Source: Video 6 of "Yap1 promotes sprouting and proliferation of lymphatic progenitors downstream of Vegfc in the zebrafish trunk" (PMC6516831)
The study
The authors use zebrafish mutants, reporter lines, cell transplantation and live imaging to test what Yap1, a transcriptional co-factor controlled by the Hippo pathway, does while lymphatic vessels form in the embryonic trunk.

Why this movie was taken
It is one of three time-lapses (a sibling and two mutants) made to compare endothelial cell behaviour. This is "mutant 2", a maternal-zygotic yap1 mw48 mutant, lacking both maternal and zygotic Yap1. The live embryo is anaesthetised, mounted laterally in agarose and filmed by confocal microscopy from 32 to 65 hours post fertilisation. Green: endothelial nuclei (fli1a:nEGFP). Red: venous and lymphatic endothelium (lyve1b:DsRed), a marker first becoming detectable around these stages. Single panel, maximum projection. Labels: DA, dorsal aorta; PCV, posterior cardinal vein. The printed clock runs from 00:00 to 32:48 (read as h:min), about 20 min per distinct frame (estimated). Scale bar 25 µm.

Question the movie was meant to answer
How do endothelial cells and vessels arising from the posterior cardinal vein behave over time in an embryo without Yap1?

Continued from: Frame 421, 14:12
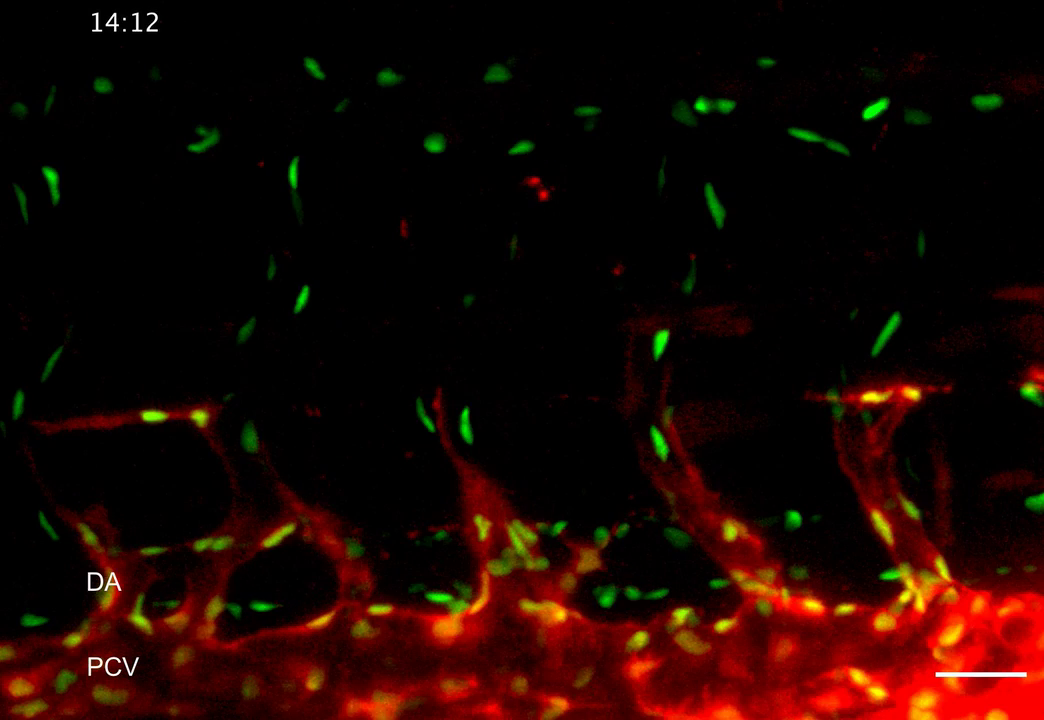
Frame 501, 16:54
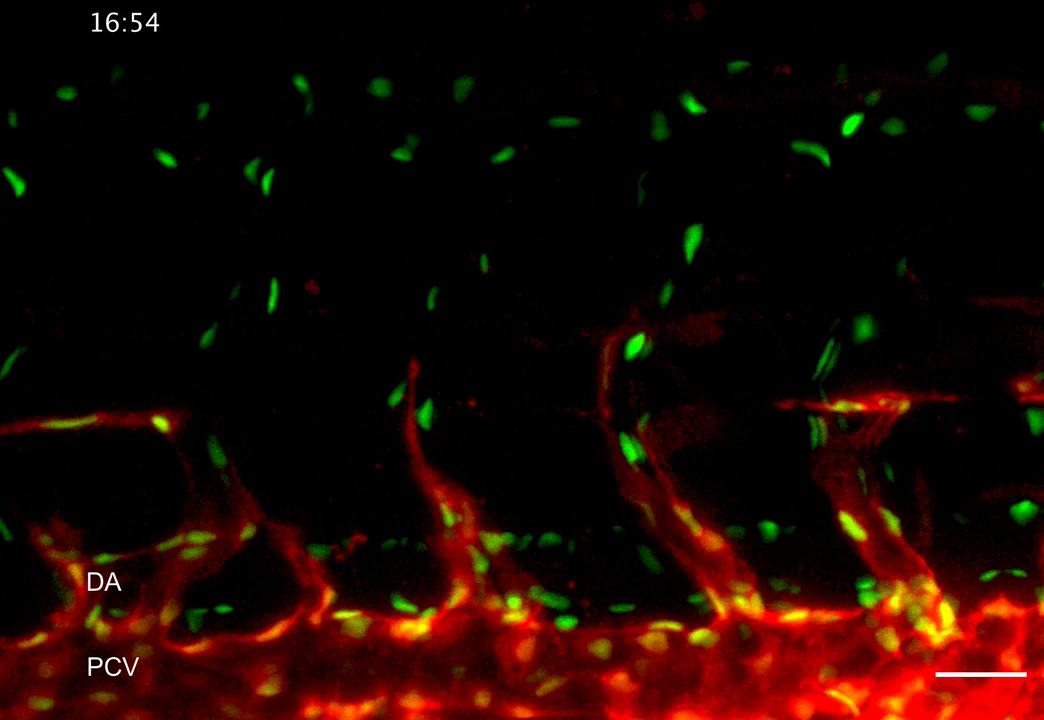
Without Yap1, the oblique sprout beside the vein-anchored sprout probably loses a cell by death. Its star-shaped lyve1b-positive cell, nucleus included, is intact until about 15:33, breaks into separate pieces by 15:53, and is nearly gone by 16:54. Simple retraction should not leave scattered fragments. Yap supports survival in some other tissues, but lyve1b-positive cells also fragment beside sprouts in the filmed sibling, at about 11:00, so this loss need not come from the lack of Yap1.

The vein-anchored sprout narrows into a slender column with fewer nuclei at its base. Its tip gains several micrometres past the intersegmental nuclei. On the far column, lyve1b:DsRed becomes more distinct along the upper intersegmental vessel, consistent with venous conversion, though flow is not visible.

At the myoseptum, the mid-trunk leading nucleus stretches and moves roughly 13 µm ahead, mostly after 15:33, while its partner stays at the corner. This is the pair's clearest sustained advance. Below them, one of the columns tying these cells to the vein thins to a faint thread at its upper end. The next pair's far process reaches out about 15 µm by 15:53, then draws back several micrometres. Several nuclei look doubled at 16:54, probably from sample motion.

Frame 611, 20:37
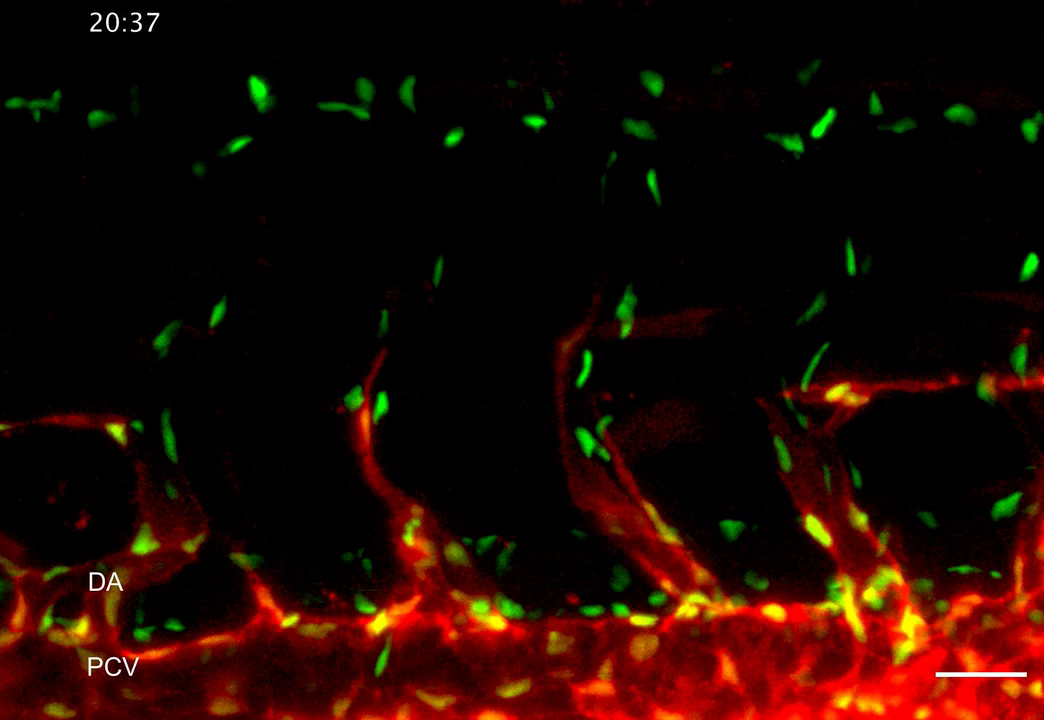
Without Yap1, neighbouring parachordal cells now nearly span a whole segment of the horizontal myoseptum. The pair above the wide column lengthens its process away from the mid-trunk by about 14 µm, in small steps from 17:35 on, leaving only a few micrometres to the next segment's lyve1b-positive cell. On the opposite side the nucleus moves in beside its partner between 20:17 and 20:37, as if the pair had repolarised. Homotypic attraction or a shared myoseptal cue could explain this; junction formation is unproven, and the tail to the column persists.

The mid-trunk leading nucleus advances until about 18:56, some 37 µm from its partner, then holds at the field's edge. The thread from these cells to one of their two venous columns parts by 17:55. The column's lower part stays on the vein as a short stump that keeps shrinking, while the other column still joins the cells to the vein. Links to the vein are thus being pruned selectively, by retraction rather than by visible death.

The far column's lyve1b:DsRed reaches higher along its intersegmental vessel. The vein-anchored sprout brightens along its shaft but its tip gains little. The doubled nuclei of 16:54 are single again, supporting sample motion.

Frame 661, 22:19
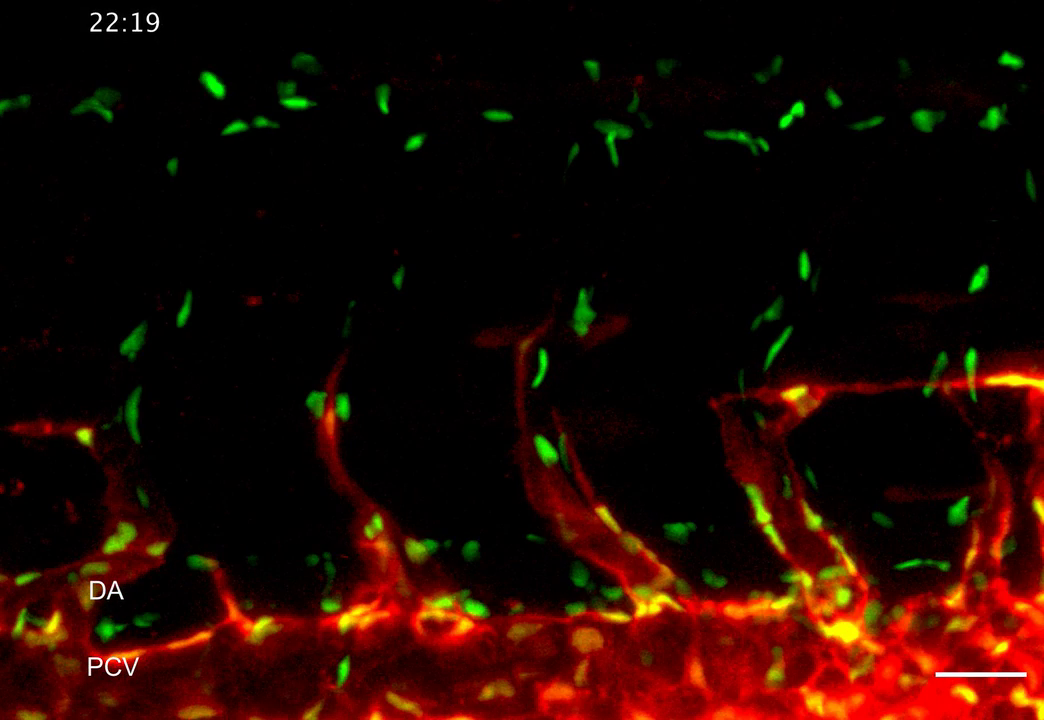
Without Yap1, neighbouring parachordal cells bridge the segment along the horizontal myoseptum. The process from the pair above the wide column nears its neighbour by 21:18, draws back by 21:38, then spans the gap by 21:58 and stays continuous at 22:19. The bridge is thin, and DsRed cannot show junctions or a lumen, so this is probable contact rather than fusion. The tail to the wide column persists, while the neighbour's own link to its column becomes faint and fragmented.

In the wide column an endothelial cell very likely divides. Its compact nucleus on one wall turns diffuse at 20:57, as nuclear EGFP spreads at envelope breakdown, and two nuclei replace it by 21:18. An intersegmental nucleus moving roughly 10 µm toward the vein joins them, so three lie in line by 21:38 where there had been two. The column also looks more tubular: nuclei lie elongated along two bright walls beside a dimmer core, consistent with flattened endothelium around a lumen, though flow is not visible.

The far column and vein-anchored sprout change little.

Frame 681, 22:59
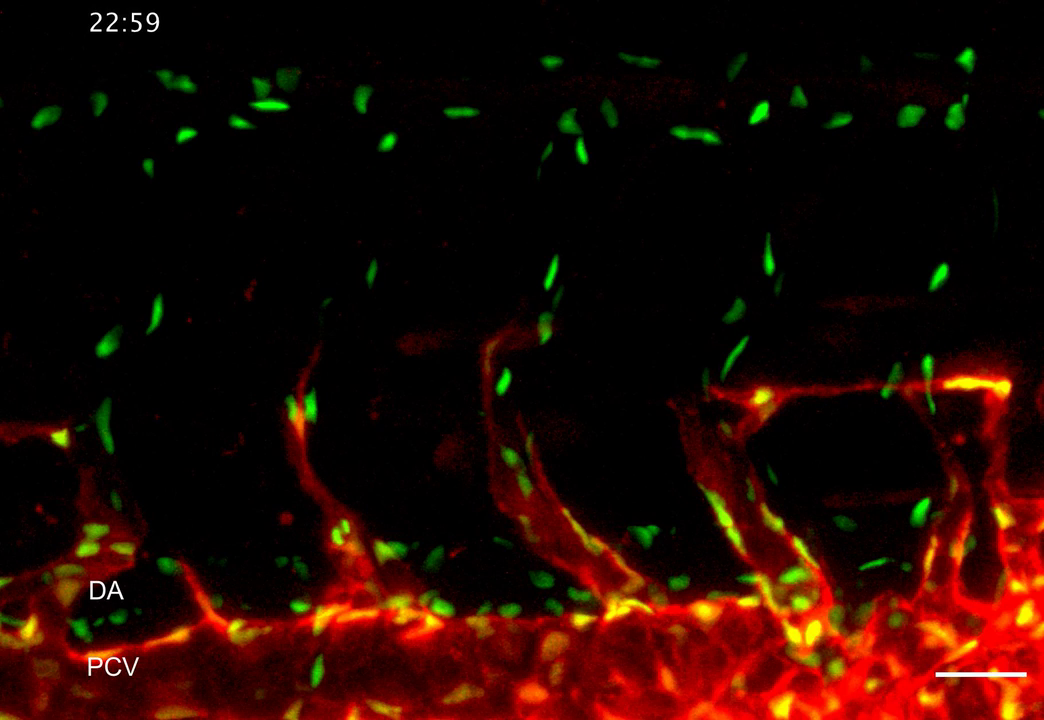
Without Yap1, an endothelial cell in the far column probably divides, the second such event in a lyve1b-positive column within about two hours. Partway up the column, its compact, bright nucleus turns large and dim by 22:39, as expected when nuclear EGFP disperses at envelope breakdown, and two smaller nuclei lie along the same axis by 22:59. The thin nucleus that was already alongside is still there, so the pair is new. Proliferation can therefore continue in these vessels, but a few divisions give no rate. Higher up, two intersegmental nuclei that had overlapped come apart by about 15 µm, more simply explained by sliding.

The parachordal bridge persists through both time steps, strengthening the case for lasting contact. The pair's process toward the mid-trunk thickens and reaches from about 10 to 14 µm, so its earlier repolarisation was incomplete.

Field drift corrects the last note: the neighbouring cell has a robust lyve1b-positive link to the vein through another column, and the fragmented strand is only a side connection.

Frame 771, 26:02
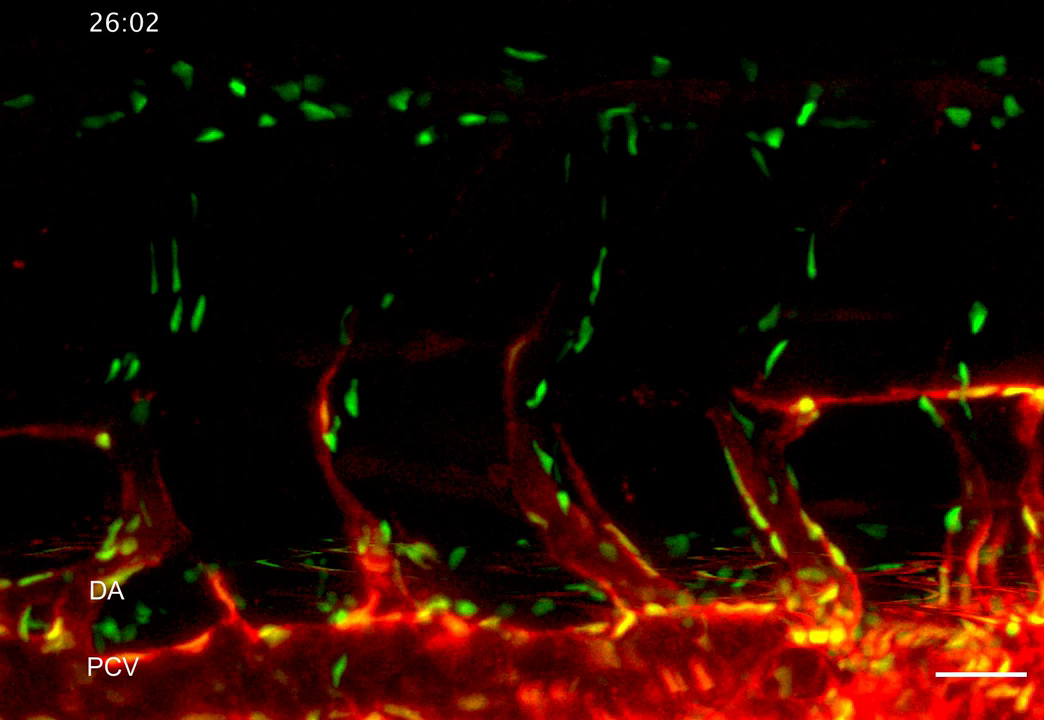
Without Yap1, intersegmental endothelial cells shift toward the lyve1b-positive columns. Beside the parachordal pair, an elongated nucleus slides roughly 6 µm from bridge level into the top of the wide column. Another drops below the bridge toward the next column, stretching along its axis. At the vein-anchored sprout, one upper intersegmental nucleus also slides several micrometres ventrally, along the lyve1b-positive strand. Joint remodelling is likely, but the direction does not itself point to venous fate: in wild-type embryos cells move dorsally in vessels that become veins and stay or move ventrally in future arteries (PMC6737902). Flow and a shared lumen remain unseen.

In the far column, the two nuclei from the suspected division persist and separate from about 8 to 13 µm, strengthening that reading. Its faint tip now points dorsally beside the intersegmental nuclei, leaving their connection less clear.

The parachordal bridge stays continuous, so contact has now lasted about four hours. At the mid-trunk only the trailing cell is in view, and it holds its corner. Paired nuclei elsewhere, and streaks near the aorta at 26:02, probably reflect embryo movement rather than division.

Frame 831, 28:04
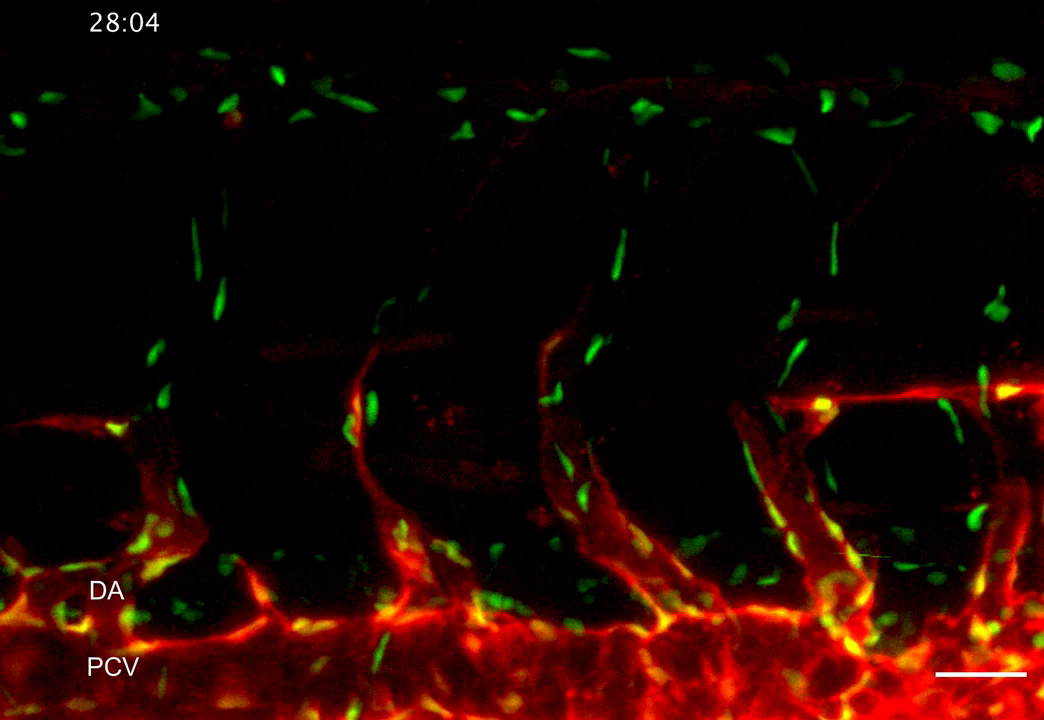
Without Yap1, the venous-derived vessels largely hold their layout, but an intersegmental cell above the mid-trunk corner probably divides and sends a daughter into the column below. Its nucleus is dim at 25:42 and round and dim at 26:02; two nuclei abut at 26:23, and the lower one stretches and slides about 18 µm ventrally into the lyve1b-positive column by 27:03. Intersegmental cells can thus supply cells to a venous-derived column.

The wide column keeps its tubular form, with elongated nuclei along both walls. In the next column, a broad trunk now shows paired bright walls and ends bluntly below the myoseptum, while its upward link thins to a faint strand. The vessel may be remodelling or losing a connection, though flow is not visible.

The parachordal bridge stays continuous, so contact has lasted about six hours. After 27:23 the neighbouring cell's nucleus becomes more compact and shifts roughly 5 µm away from the pair, without breaking contact. The mid-trunk trailing cell stays at its corner.

The vein-anchored sprout's tip now falls short of the upper nucleus, so that contact has not clearly stabilised. Upper intersegmental nuclei that looked paired are single again, supporting embryo movement.

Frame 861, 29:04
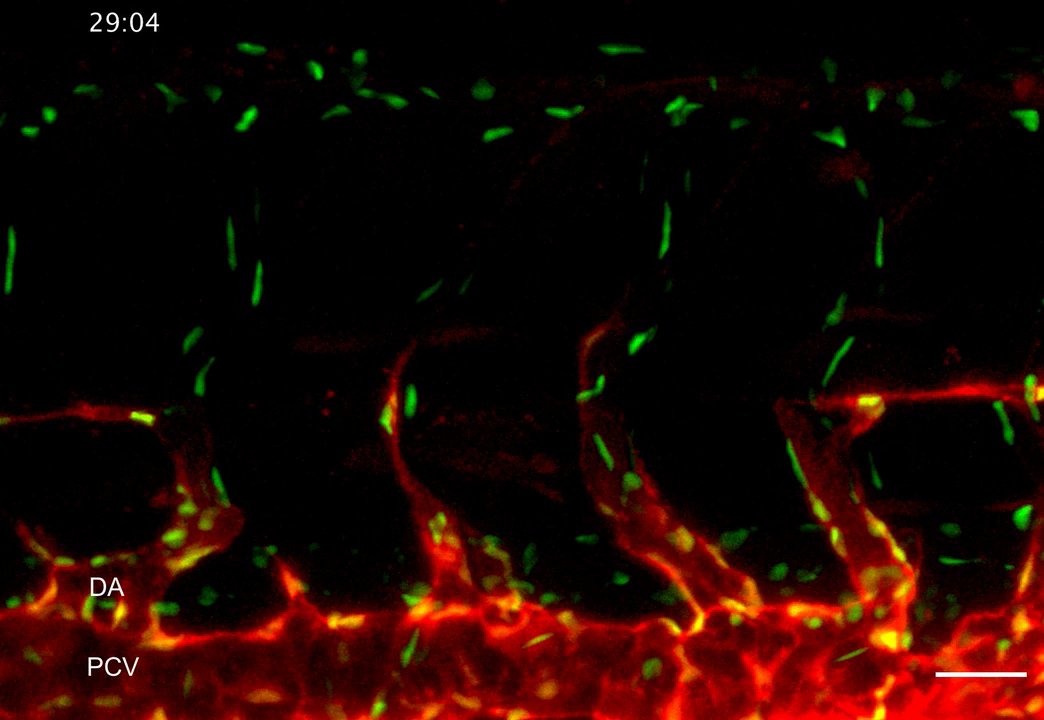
Without Yap1, the parachordal and venous-derived vessels remain stable, while endothelial cells still shift within them. The parachordal bridge stays continuous, so contact has lasted about seven hours. A fine lyve1b-positive strand now spans the gap between the pair's rear process and the blunt top of the wide column by 28:44. It could be a probe or a new link, but overlap in projection is possible.

Intersegmental cells do not move only toward the vein, as the earlier downward shifts might suggest. Beyond field drift, nuclei above the far column and the vein-anchored sprout move about 4–5 µm dorsally. The vein-anchored tip does not follow, weakening the case for a settled connection there. In the far column, the lower suspected daughter nucleus becomes rounder but stays separate.

In the column beneath the mid-trunk pair, clustered nuclei spread out by 29:04, probably through rearrangement rather than division. Above it the trailing parachordal nucleus, compact at the corner for hours, stretches along the myoseptum from 28:24 and gains a few micrometres, as if its cell were turning out of the corner; its leader is still outside the field.

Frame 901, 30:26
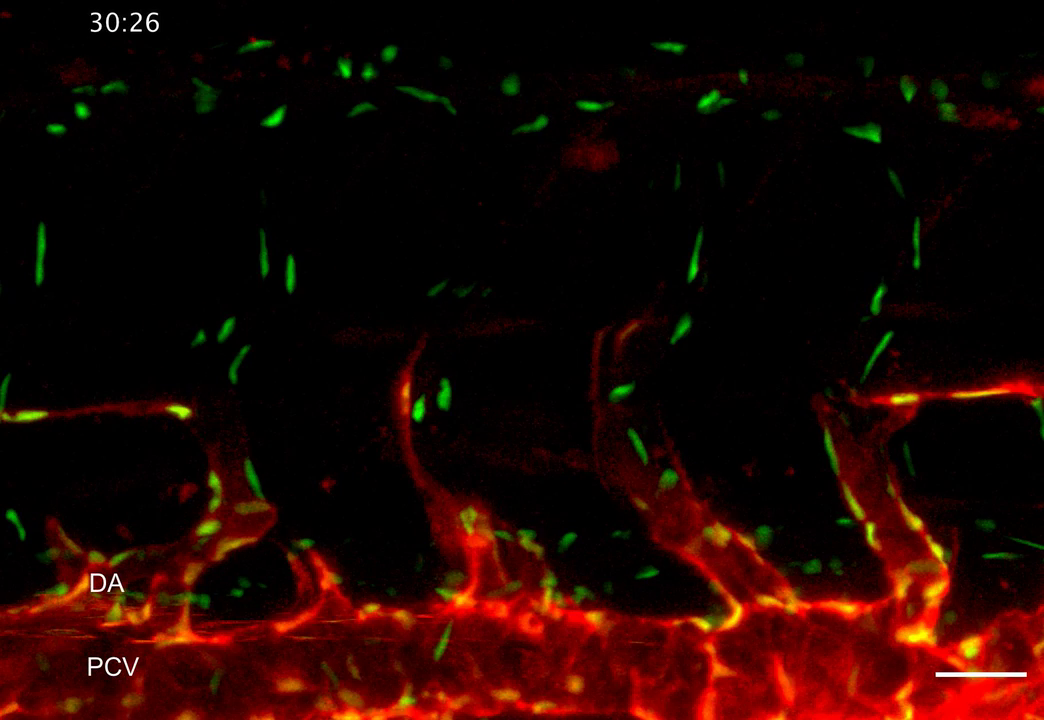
Without Yap1, parachordal cells can still move nuclei along the established bridge. The paired nuclear signal at the corner above the wide column stretches into the bridge by 30:05, with a thin second nucleus about 10 µm away. By 30:26 it lies about 21 µm away, while one nucleus stays at the corner. The pair's two nuclei separating is the likeliest reading; division is possible, but no dispersed nuclear signal is seen. The thin nucleus, moving roughly 0.5 µm per minute, suggests a cell pulled along the strand that bridges the segment. The bridge has now lasted over eight hours, but the strand joining the pair's rear process to the wide column's top is only intermittently clear, so it may be a probe.

The mid-trunk leading nucleus comes back into view by 30:05–30:26, about 43 µm ahead of its partner, little farther than at 18:56. This pair has nearly stopped. In the far column, the suspected daughters keep their spacing of about 12 µm.

At 30:26 the far column's tip appears doubled, and the vein-anchored strand lies beside its nuclei. Both changes appear abruptly with streaks near the aorta, so embryo movement is likelier than vessel splitting.

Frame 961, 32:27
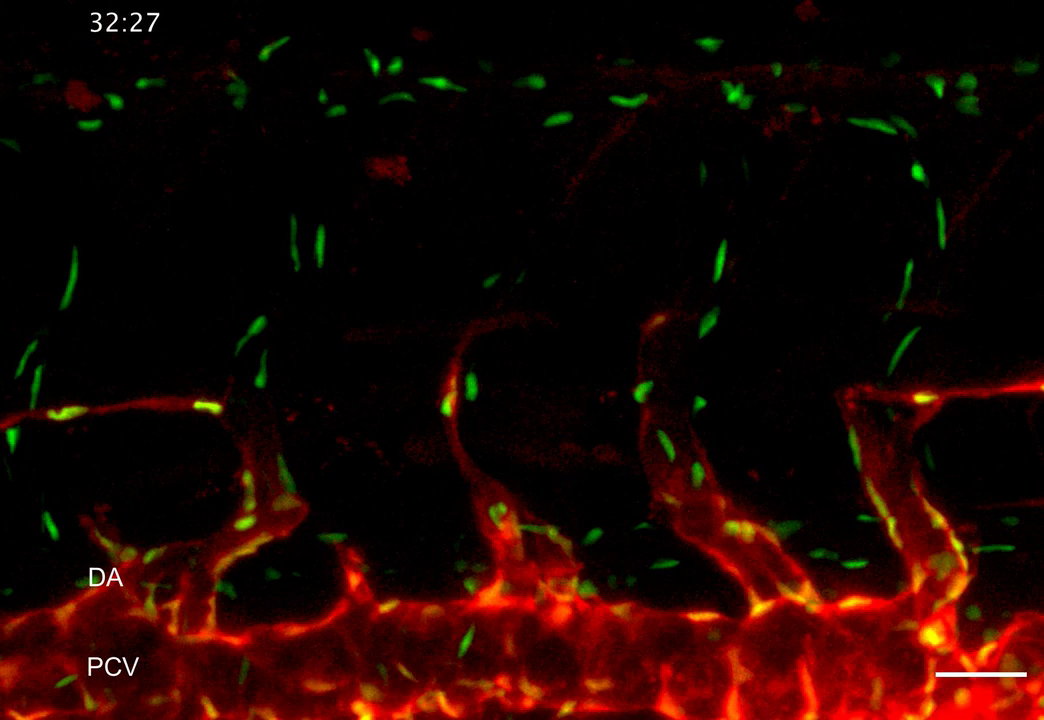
Without Yap1, a parachordal cell completes a move along the bridge. The slender second nucleus lies about 32 µm from the corner by 30:46, thickens near the neighbouring cell and stays there at 31:26, then falls outside the field as the embryo drifts. This supports the last note's reading that the pair has separated, with the bridge as its track; the neighbour's own nucleus sliding back is a less likely alternative.

No cell has visibly left the horizontal myoseptum at about 64 hpf. In other work these cells move off dorsally or ventrally after some ten hours there, mostly along arteries (PMC9042226). The filmed sibling also keeps its cells at the myoseptum to the end of its movie, so their presence here is not a defect. The bridge has persisted for over ten hours, and the strand joining the pair's rear process to the wide column's top now looks continuous, making a link likelier.

The mid-trunk trailing nucleus gains a few micrometres on its leader, which holds its place.

In the far column, a thin nucleus lying along one wall leaves it at about 31:06 and becomes compact just beyond the tip, a dorsal slide rather than a division. The suspected daughters keep their spacing.

